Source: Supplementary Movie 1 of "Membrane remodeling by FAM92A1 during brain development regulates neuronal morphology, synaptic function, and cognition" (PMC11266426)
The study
The authors made FAM92A1 knockout mice and study what this membrane-binding protein does in the brain, in neurons and in cultured cells. For endocytosis they use primary fibroblasts isolated from the ears of adult mice of each genotype.

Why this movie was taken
It is the wild-type (FAM92A1+/+) control of a set of three; the other two movies show FAM92A1+/- and FAM92A1-/- fibroblasts. Living cells were incubated with 4 µM FM1-43, a fluorescent dye used to follow endocytosis, for 7 min in complete medium, then filmed on a confocal microscope. Green is presumably FM1-43; the grey image appears to be transmitted light (the paper does not state the colours). Single panel, no printed clock or scale bar. The legend gives 30 s between frames for 50 min, which fits the 100 frames; display rate 7 frames per second. The pixel size is not given.

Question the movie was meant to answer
Is FM1-43 taken up by wild-type fibroblasts, and if so where and when does the signal appear?

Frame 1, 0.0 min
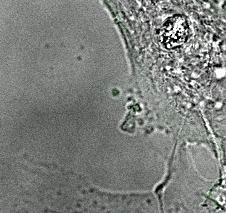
A well-spread adult ear fibroblast is in the early stage of dye loading, with FM1-43 mostly on its surface and little yet visible inside. Its organelle-rich body is crowded with granules and refractile vesicles or droplets, and holds one round, dark-rimmed body packed with coarse refractile granules. That body is more likely a large granule-filled vacuole or an engulfed or overlying remnant than the nucleus. The cell body thins into a flat lamella, and slender processes run from it toward neighbouring cells.

Fibroblasts constantly pinch plasma membrane inward through clathrin-coated pits and other routes, then sort these vesicles through early endosomes to recycling or lysosomes. FM1-43 is nearly dark in water and fluoresces once inserted in the outer leaflet. Its charged head keeps it from readily crossing the bilayer, although in other cells it can pass through open mechanosensitive channels (PMC1779769, PMC9861983). In an intact cell, bright internal puncta would therefore normally mean internalised surface membrane, whereas a diffuse glow is less specific. The FAM92A1 BAR domain forms a crescent-shaped dimer that binds lipid with its concave face (PMC12269497), and this wild-type cell sets the normal uptake for comparison with the mutants.

After 7 min in dye, weak signal follows the cell's free margin and a haze covers the lamella. It is stronger on the edge of a neighbouring cell and on small bodies at the lamella tip, possibly membrane fragments or shed vesicles. The organelle-rich cytoplasm lacks clear labelled puncta, so any endosomes already loaded are probably too dim or out of focus.

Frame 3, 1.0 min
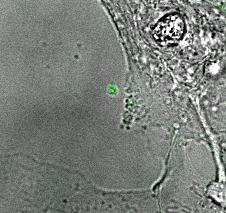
The fibroblast is remodelling its edge quickly, while dye uptake into its interior remains undetectable. At the lamella tip, the triangular loop of membrane collapses within a minute into a compact, beaded cluster. This suggests local retraction, in which actomyosin pulls the edge in and slack membrane breaks into beads or small blebs. The thin process, which earlier ran as a fine thread into the lamella, now seems to end in a rounded bead, so it may be losing its grip there.

FM1-43 brightens steadily on the isolated body just outside the tip, and weaker signal is scattered over the cluster. Exposed membrane on a shed fragment would probably keep taking up dye, but this is not evidence of endocytosis. A focus shift may contribute, since the bundles along the free margin, probably actin stress fibres, and the fibrous cytoplasm also sharpen. Around the granule-filled body, organelles rearrange but still show no distinct labelled puncta.

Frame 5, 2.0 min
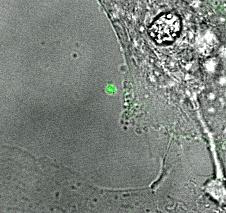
The lamella is now beading along more of its edge, and its exposed membrane is picking up FM1-43 while the organelle-rich interior stays essentially unlabelled. Small round bodies extend from the tip cluster up the free margin and along the lower edge toward the thick process, carrying weak dye signal. Local actin-driven retraction or blebbing probably breaks the thin edge into these beads. Their position favours dye in surface membrane, though small endosomes in so thin a lamella cannot be excluded.

The isolated body outside the tip brightens and fills in, as accessible or damaged membranes would while dye keeps partitioning into them. The thin process still meets the lamella edge as a fine thread and its terminal bead is gone, so my earlier suggestion that it was losing its grip is not supported.

Large refractile bodies beside the granule-filled body become more prominent without dye. They may be droplets or vacuoles moving into focus, since a focus change is likely, so new vacuole formation cannot be claimed.

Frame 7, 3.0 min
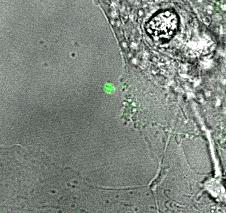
The fibroblast keeps reshaping its lamella tip, and FM1-43 stays with the peripheral membrane rather than appearing as distinct puncta inside. The beads that lined the free margin thin out, leaving a small upper group and a compact dye-marked cluster below, so the beading reported at 2.0 min is not simply spreading along the edge. Beads may have been drawn together or reabsorbed as cortical actin contracted, though some may only have left focus. The outlying body remains the brightest and fills in further, as expected if dye is still partitioning into accessible membrane.

Unlabelled refractile vesicles now crowd the free margin where fibrous bundles were clear, and the large bodies beside the granule-filled body change shape. Organelle transport or cytoplasmic flow could do this, but focus change is also likely. Because these vesicles lack detectable dye, they are probably not freshly internalised surface membrane. The fine process stays attached to the lamella, so this contact survives the remodelling.

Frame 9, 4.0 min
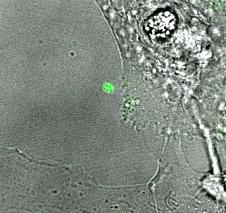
A neighbouring fibroblast, flat and nearly organelle-free at its border, throws up a membrane ruffle. A short, sharp ridge rises on its edge within 30 s, then flattens somewhat as it lengthens along the margin toward the arc-shaped edge. Rac-driven branched actin polymerisation probably lifts this fold. In other fibroblasts such ruffles can close into macropinosomes, but here no dye-filled vacuole forms behind it, so this is edge motility, not demonstrated uptake.

In the main cell, the dye-marked tip cluster draws into a tighter clump of rounded beads while the small group above it fades, consistent with continued local contraction or reabsorption. A refractile bead is back where the fine process joins the lamella, so its earlier disappearance may have been a focus effect; the contact itself still holds.

The outlying body no longer brightens, but its signal has reached the ceiling of the display, so whether its membrane has come to equilibrium with the dye cannot be told. Organelles near the granule-filled body keep shuffling without clear FM1-43 puncta, so endocytic uptake there remains undetected.

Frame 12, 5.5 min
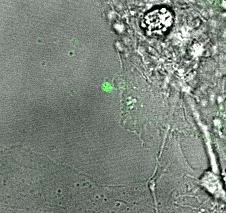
The fibroblast switches from contracting its lamella tip to spreading it again. The lower tail of the bead clump thins out, and by 5.5 min a thin sheet with a faintly FM1-43-marked edge lies there, with a short spike below that could be a filopodium or retraction fibre. Rounded, dye-outlined membrane also bulges toward the outlying body, first as a faint strand and then as loops. Actin-driven lamellipodia or blebs could do this, and the outline labelling fits dye in surface membrane. One small labelled spot inward of the clump could be an early endosome or another bead.

The neighbour's ruffle shortens along its margin and flattens within about a minute, leaving no dye-filled vacuole, which favours a failed fold over macropinocytosis.

Refractile vesicles bulge at the upper margin, possibly through refocusing, and remain unlabelled. The granule-filled body keeps its dark rim while its coarse granules change pattern, as the loose contents of a large vacuole or engulfed remnant would. A few fixed spots on the bare substrate begin to take dye, so FM1-43 also binds material outside the cells.

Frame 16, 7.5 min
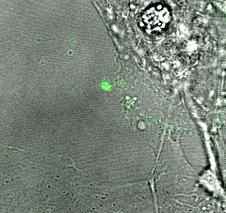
The fibroblast fails to hold the sheet it had just spread and turns that margin into rounded membrane. By 6.0 min the sheet and its spike have pulled back to a small loop, and by 7.0 min FM1-43 marks a beaded lower edge from the clump to the fine process. At 7.5 min a smooth sphere, much larger than the beads, sits on this edge with only weak dye signal. Its shape and sudden appearance suggest a bleb, where pressure pushes membrane off the actin cortex, but a vacuole from a folded edge is possible. It is not clear evidence of uptake.

The bulge facing the outlying body rounds into a ring and then blurs, without moving inward. The labelled spot inside the clump fades by 6.5 min, so the early-endosome reading gains no support. The neighbour raises fresh short ridges near its border, probably new ruffles. Organelles in the cell body reshuffle, still without distinct FM1-43 puncta.

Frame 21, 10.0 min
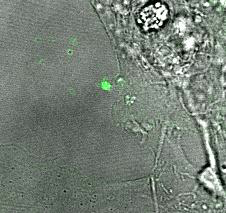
The fibroblast regains the ground it had lost at the lamella tip, pushing out a new sheet that then folds. The smooth sphere is gone by 8.0 min, leaving an FM1-43-marked fringe and no dye-filled vesicle. A retracted bleb remains likely, though a collapsed vacuole or a focus shift could look similar. From 9.0 min a thin sheet spreads below the bead clump, and by 10.0 min irregular ridges stand near its lower edge. Branched actin probably drives the spreading, while weak adhesion would let the edge lift and ruffle.

The bulge facing the outlying body swells into a wider ring by 9.0 min, then shrinks to a faintly labelled bead by 9.5 min, which fits bleb growth and retraction. The neighbour's ridge peaks at 8.0 min and flattens within 30 s.

A faint, even FM1-43 signal now sets both the lamella and the neighbour apart from the bare gap between them, as dye spreads through their surface membranes; signal over bare substrate has risen too. At the base of the thick process, a curved, organelle-poor flap becomes distinct, perhaps an overlapping lamella. Cell-body organelles keep moving without distinct dye puncta, so active ruffling has not yet produced detectable uptake.

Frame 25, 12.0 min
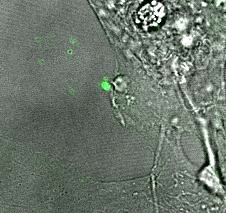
The lamella tip keeps throwing up folds, and one may close into a vacuole, since large-scale membrane folding here is fast and repeated. The ridges that stood near the lower edge give way within 30 s to a smooth sphere, which fades at 11.0 min while lying slightly inside the dye-marked margin and is gone by 11.5 min. That position and the ridges before it make a short-lived macropinosome more plausible than they did for the 7.5 min sphere, but a bleb on the upper surface could look the same, and no clear FM1-43 ring marks it.

Ruffling then shifts to the side facing the outlying body. A small crescent grows by 11.5 min into a tall arc around a rounded body, touching the outlying body, then tightens by 12.0 min as a new ridge runs down the edge. Actin probably drives this cup-like fold, though closure is not shown.

Refractile organelles gather toward the base of the thick process. Faint signal in the dark rim of the granule-filled structure is too near background to call uptake.

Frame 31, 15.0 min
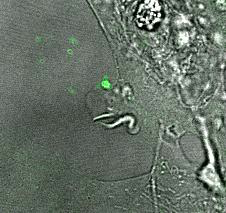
The fibroblast runs a fuller protrusion cycle at its lamella tip: the cup collapses, a broad sheet spreads, and the sheet then lifts into tall folds. By 12.5 min the cup-like arc has crumpled into beads without leaving a dye-ringed vacuole, so it probably failed to close. From 13.0 min a thin, faintly FM1-43-edged sheet advances, and by 15.0 min it rounds out past the outlying body. Branched actin probably pushes it forward. At 13.5 min a clear-centred ring sits on its lower margin, but it is gone within 30 s, more like a bleb or a briefly curled fold than a sealed macropinosome. The lower margin then folds from 14.0 min and within a minute stands up as paired, sinuous ridges, as poorly anchored membrane would. These could trap fluid, but no lasting vesicle is visible yet.

In the neighbour, between the fine and thick processes, a long thin thread writhes into a curled loop. It behaves more like a mitochondrion than a strand of surface membrane, and the bright dots on it carry too little dye to call endosomes. A faint patch below the granule-filled structure could be early internal signal, but it is too weak and diffuse to establish uptake.

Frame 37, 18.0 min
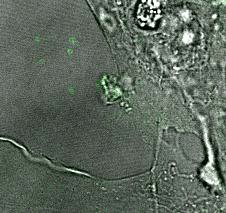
The fibroblast loses its raised sheet and takes hold of the FM1-43-labelled outlying body, which so far remains outside or on its surface. The tall folds shorten and branch by 15.5 min, then collapse by 16.0 min into a beaded margin that reaches the body. From 16.5 min the body's compact signal breaks up, and by 18.0 min dye marks a wider mass of beads and folds. Ruffles probably gathered and deformed this membrane; dye or lipid exchange with the cell surface could add to the spread. Phagocytosis could start this way, but no engulfment is visible.

An unlabelled sphere inside the margin at 16.5 min fades by 17.5 min, so it is again either a macropinosome or a surface bleb. The flap at the thick process loses its outline by 17.0 min.

The faint patch below the granule-filled structure recurs, making random noise less likely, but autofluorescence remains possible. By 18.0 min the neighbour's margin abruptly raises its longest ruffle yet.

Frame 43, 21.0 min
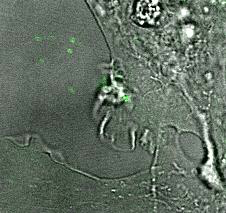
The fibroblast now pulls part of the captured FM1-43-labelled body onto or into its lamella, the best uptake candidate so far. By 18.5 min a compact, bright piece separates on the cell side of the beaded mass. It moves further inward until about 20.0 min, then stalls just inside the margin and dims, while dye remains in the outer part. Actin retrograde flow probably drags it, and phagocytosis could engulf it, but it may still lie on the upper surface. Beside it a ring-like vacuole or fold, without dye filling, appears at 19.5 min and narrows to an oval; clear-centred profiles remain there at 21.0 min, so it may be a sealing macropinosome.

Above it, a ruffle rounds into an open loop at 20.0 min and folds down within a minute, with clear profiles at its base, so closure can be neither shown nor excluded. The lower margin spreads again from 20.5 min and stands up in ridges. The neighbour's long ruffle vanishes within 30 s; a folded sheet replaces it by 21.0 min.

Fine branched threads, probably mitochondria, reach into the lamella. The faint patch below the granule-filled structure sharpens into a spot at 19.0 min, then fades, making an endosome somewhat more plausible.

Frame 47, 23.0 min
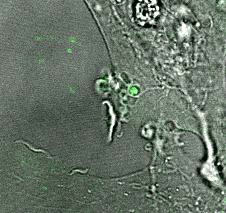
The fibroblast now seems to enclose the captured FM1-43-labelled material in a vacuole, the strongest sign of uptake so far. The irregular piece inside the margin rounds up by 22.0 min within a clear-rimmed compartment, then brightens and shifts slightly inward by 23.0 min, so the stall and dimming I noted were temporary. Dye fills the centre more than the rim, which fits a labelled fragment in a phagosome or macropinosome better than small coated-vesicle endocytosis. A pocket still open to the surface remains possible, and better focus could contribute to the brightening.

Elongated clear or faintly edged vacuoles collect beside it, probably from collapsing ruffles. A thin thread, probably a mitochondrion, extends from the thick process toward the vacuole and meets it in projection by 22.5 min, though contact is unproven.

The neighbour's flat edge shows its first few FM1-43-positive granules, at 22.5 min. Away from any ruffle, they are candidates for ordinary endosomes, though they do not yet persist.

Actin-driven cycling continues: tall folds draw into one thick ridge by 22.0 min, a new sheet spreads at 22.5 min and stands up as a sharp ridge by 23.0 min. Beside the fine process, another fold curls into a ring without dye filling.

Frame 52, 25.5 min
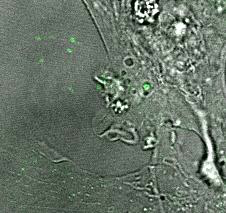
The fibroblast carries its FM1-43-labelled compartment deeper, strengthening the case that this membrane has been internalised. The compartment moves steadily from the bead clump toward the organelle-rich body, staying compact while the folds behind it are reshaped, as expected of a phagosome or macropinosome drawn by actin flow or microtubule motors. Its signal becomes smaller and off-centre from 24.0 min, with an unlabelled pocket beside it. Compaction, docking of another vacuole or tilting out of focus could explain this, and fusion is not shown.

A clear-rimmed, unlabelled vacuole leaves the clump by 24.0 min and moves inward, still round at 25.5 min. This persistence makes it the best macropinosome candidate, unlike the earlier fleeting spheres; dye in its membrane may be too dilute to detect. The probable mitochondrial thread kinks and withdraws by 24.5 min, so its meeting with the labelled vacuole was brief.

The sharp ridge crumples within 30 s, and a new sheet spreads and folds into a broad loop by 25.5 min, so membrane folding continues alongside uptake.

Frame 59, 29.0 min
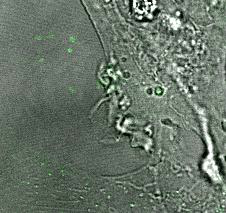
The fibroblast completes the inward delivery of its FM1-43-labelled compartment and brings an unlabelled vacuole against it, as maturing endocytic compartments often do. The labelled compartment advances until 27.0 min, then halts at the edge of the organelle-rich body. Between 25.5 and 26.5 min its dye-free pocket shifts from one side to another, and by 27.0 min the whole compartment is round. This favours a labelled fragment moving inside a fluid-filled phagosome or macropinosome, although a separate vacuole circling or fusing with it could look similar. Its dye signal falls to about a third of its 23.5 min level by 29.0 min, through focus, bleaching or dispersing contents.

The clear macropinosome candidate drifts inward, then drops beside the labelled compartment between 28.0 and 28.5 min, probably under microtubule motors or cytoplasmic flow. The pair stays together at 29.0 min, but the clear vacuole gains no obvious dye, so docking is plausible and fusion is not shown. Nearer the clump, a much smaller vacuole carries faint dye from 26.5 min.

The neighbouring fibroblast now holds scattered FM1-43 puncta in its thin cytoplasm, many near fine filaments, as endosomes moving on cytoskeletal tracks would. Meanwhile the main cell's lamella tip keeps spreading and folding: the broad loop crumples by 26.0 min, and a sheet visible at 28.0 min becomes tall ridges within 30 s.

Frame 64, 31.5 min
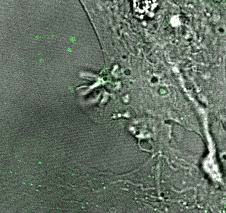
The fibroblast attempts another cup closure at its lower margin and fails. Tall ridges give way to thin sheets by 29.5 min, which fold into loops and, by 30.5 min, curl into a thick-walled ring around a round cavity. This looks like a macropinocytic cup driven by branched actin, but by 31.5 min it has broken into beads and a thin loop with no vacuole moving inward. At the bead clump, a single fold at 30.5 min becomes a fan of ridges within 30 s, perhaps a sheet stiffened by actin bundles.

The paired vacuoles part, rejoin and separate again, the clear one shifting toward the cell body. Docking now looks transient, with no sign of fusion. The FM1-43-labelled compartment turns more irregular and stays much dimmer than at its entry, through content rearrangement or tilting out of focus.

Just inside the clump, the small, faintly dyed vacuole present since 26.5 min holds its place through 31.5 min, a possible early endosome. Clear vacuoles nearby stay round, so they are more convincing macropinosomes than the collapsed cup. In the neighbour, FM1-43 puncta keep their foothold and become slightly more numerous.

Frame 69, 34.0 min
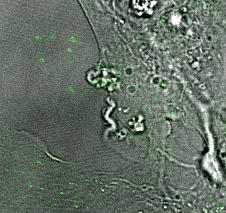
The fibroblast brings the FM1-43-labelled compartment and the clear vacuole back together, so their meetings are repeated rather than a single encounter. The labelled compartment tightens around a small bright spot by 32.5 min without gaining much signal overall. It then moves next to the clear vacuole at 33.5 min, touching it in projection by 34.0 min. Dye now lies more around its rim, possibly because its contents have loosened or shifted. The clear partner gains no obvious signal, so neither fusion nor dye exchange is shown.

Just inside the bead clump, a pale refractile body fades by 32.5 min, and a clear, round vacuole with a faintly dyed rim emerges nearby at 33.0 min and sharpens by 34.0 min. A collapsing fold may have sealed into a macropinosome, though refocusing could also reveal it. The nearby small dyed vacuole loses its signal by 32.0 min, perhaps through refocusing, after holding it for about 5 min.

The neighbour keeps accumulating FM1-43 puncta, now several across its flat cytoplasm, while raising long ruffles. In the main cell the fan of ridges collapses within 30 s, and a sheet spreads at the lower margin by 33.5 min and buckles into a tall, sinuous ridge by 34.0 min.

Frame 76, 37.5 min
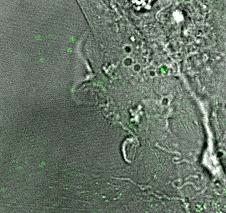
The fibroblast gains several vacuoles at once, the clearest sign yet of macropinocytosis. As the bead clump shrinks from 35.0 min, a larger vacuole with faint FM1-43 signal appears against its inner side. By 36.0 min a string of round, mostly clear vacuoles lies between clump and cell body, and several persist to 37.5 min. Collapsing folds probably sealed around fluid; refocusing may reveal some. Faint dye in a few fits thinly labelled membrane enclosing water, where FM1-43 stays dark.

The labelled compartment loses its rim-weighted look and becomes a compact body by 36.0 min, about three times brighter than at 34.0 min, at the organelle-rich border. Condensing contents could concentrate dye-bearing membrane, though focus or dye delivery from other vesicles could contribute. Its clear partner separates by 34.5 min; a small vacuole next to it at 37.5 min may be another, so docking remains brief and fusion unproven.

The sinuous ridge curls into a thick fold by 35.0 min. A new sheet spreads from 36.0 min and folds by 37.0 min, and another reaches up the free margin by 37.5 min. Spreading now closes the small gap beside the fine process: a faintly striated sheet fills it from 35.5 min and the process loses its outline. Since early in the movie the cell body has also slid away from the neighbour's arc-shaped edge while the substrate spots stayed fixed, so the cell is migrating as it ruffles.

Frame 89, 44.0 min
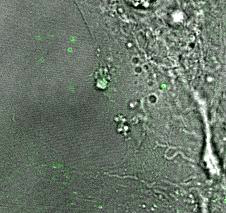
The fibroblast now folds its upper surface as well as its edge, and one such fold may have sealed into a macropinosome. A crescent well inside the margin at 38.5 min is gone by 39.5 min without leaving a clear vacuole. A second, short at 42.0 min, lengthens into a curved ridge by 43.0 min. By 44.0 min it is gone and a large, clear-rimmed vacuole lies near its inner end. Actin-driven dorsal ruffling with closure fits this sequence, though sealing is not seen and the vacuole could have moved in or come into focus.

Earlier clear vacuoles gather into a cluster beside the organelle-rich body, probably through microtubule transport. Faint FM1-43 near them is too intermittent to show dye transfer. The labelled compartment dims at 42.0–43.0 min, then becomes small and bright again, slightly back toward the lamella, so its delivery inward is not strictly one-way.

The neighbour reaches its densest set of FM1-43 puncta so far around 42.0 min, and they also gather near the base of the thick process, as endosomes collecting toward a cell centre would. In the main cell, the edge sheets collapse into two beaded clumps; the upper, more strongly labelled one probably concentrates folded surface membrane.

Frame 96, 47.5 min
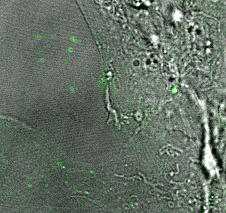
The fibroblast keeps the large clear vacuole reported at 44.0 min and moves it against the FM1-43-labelled compartment. It stays round through 47.0 min, unlike the fleeting edge spheres, so a sealed macropinosome is now more convincing. The labelled compartment almost vanishes at 45.0 min and is bright again by 46.0 min, probably a focus shift since the vacuole also loses contrast. The two then lie side by side until 47.0 min. By 47.5 min the labelled body has moved inward to the base of the thick process, and a clear vacuole now sits on its cell-body side. This may be the same partner swung past it or another; it carries no obvious dye, so fusion remains unproven.

The upper edge clump unfolds as its dye signal weakens, supporting the idea that it held bunched surface membrane. From 46.0 min a thin sheet spreads between the clumps, curls into a cup at 47.0 min and becomes an upright ridge within 30 s, with no clear closure. The neighbour raises another brief ruffle at 46.5 min.

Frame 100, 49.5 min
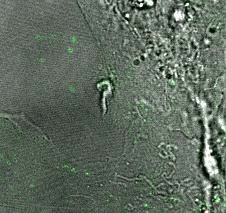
The fibroblast holds its FM1-43-labelled compartment at the base of the thick process while membrane folding continues. The compartment dims and blurs by 48.5 min, partly sharpens, then lies against a clear vacuole, fainter again, at 49.5 min. Focus drift, bleaching or loosening contents could explain this; without clear dye gain in the partner, fusion remains unproven. Other clear vacuoles line up, cluster and thin out near the organelle-rich body, probably through microtubule transport, though some may have left focus.

At the lamella edge, the upright ridge flattens by 48.5 min. A new fold then curls into a dye-marked, thick-rimmed ring with a tail, a possible macropinocytic cup not seen to close. A sinuous dorsal ridge peaks at 49.0 min and collapses within 30 s, as does the neighbour's long ruffle.

Overall, two forms of uptake are likely in these wild-type cells. The main cell probably takes in labelled membrane within one large compartment. The neighbour has accumulated small FM1-43 puncta since about 22.5 min, spread along its flat edge and beside the lower thick process, which are probably endosomes. Dense loading throughout the main cell's organelle-rich body is not evident.

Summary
Fibroblasts turn over surface membrane by pinching in small vesicles and by folding actin-driven ruffles into large vacuoles. FM1-43 fluoresces in membrane, so labelled surface that is internalised should stay bright inside.

At 0–5.5 min, dye marked the lamella margin, beads and an outlying body, perhaps a membrane fragment, while the cell interior lacked clear puncta. By 10.0 min a faint, even signal set the lamella and the neighbour apart from the bare gap. The lamella tip repeatedly spread, folded and collapsed. Ruffles caught the outlying body by 18.0 min. A labelled piece moved inward from 18.5 min, rounded up in a clear-rimmed compartment by 22.0–23.0 min and reached the organelle-rich body by 27.0 min, as expected of a phagosome or macropinosome carried by actin flow or microtubule motors. In the neighbour, small FM1-43 puncta, probably endosomes, appeared from about 22.5 min and were regularly present from 28.5 min. Clear vacuoles, probably macropinosomes, formed a string at 35.0–37.5 min and repeatedly met the labelled compartment without demonstrated fusion. The main cell's body migrated away from the neighbour's arc-shaped edge while its lamella closed the small gap beside the fine process (35.5–38.0 min). By 49.5 min the compartment lay at the base of the thick process, fainter.

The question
The movie answers with a probable yes: wild-type fibroblasts take up FM1-43. Signal first lies on edges and the outlying body (0.0–5.5 min). Two internal signals follow. One is the compartment entering from 18.5 min, enclosed by 22.0–23.0 min and still inside at 49.5 min; its brightness rises and falls severalfold, so its dye content cannot be read from one frame. The other is the neighbour's small puncta, seen from about 22.5 min and most numerous near 42.0 min. The compartment's inward travel supports internalisation, but without optical sections or dye washout a surface-connected pocket is not excluded. Focus shifts could reveal some puncta. Dense loading of the main cell's organelle-rich body is not evident. Fixed spots and haze on the cell-free substrate also brighten, and FM1-43 can enter other cells through mechanosensitive channels (PMC1779769, PMC9861983), so a diffuse rise alone does not prove endocytosis. In the companion movies, dye signal barely rises in the FAM92A1+/- field and stays near zero in the FAM92A1-/- field, which fits reduced labelling, but one field each with unknown settings cannot give a rate or isolate endocytosis.

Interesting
1. The fibroblast seems to capture and internalise an outlying labelled body (18.0–27.0 min), possibly clearing shed membrane or debris. Capture is fairly certain, engulfment moderately so. An impermeant surface quencher during z-stack imaging would test enclosure; PI3K inhibition should reduce it if it is phagocytic.

2. Many ruffles and cups collapse, whereas a few clear vacuoles persist. Closure may therefore limit macropinocytosis in this cell. Confidence is moderate, because focus changes could reveal or hide vacuoles. Fluorescent 70-kDa dextran with an actin reporter would distinguish sealed vacuoles, and Arp2/3 or Na+/H+ exchange inhibitors would test the mechanism.

3. Adjoining cells show different uptake: one large labelled compartment and mostly clear vacuoles in the main cell, small puncta in its neighbour (22.5–49.5 min). They may favour different endocytic routes, or the neighbour's thin edge may simply show small endosomes better. Confidence in the puncta is moderate. Labelled transferrin with dextran, and dynamin inhibition, would separate the routes.

4. The labelled compartment and clear vacuoles meet and part repeatedly (28.0–49.5 min). This could be brief docking, kiss-and-run exchange, or chance crowding on shared microtubule tracks. Contact in projection is clear, but exchange is unsupported. Rab5, Rab7 and LAMP1 reporters, two-colour cargo and nocodazole would separate these possibilities.

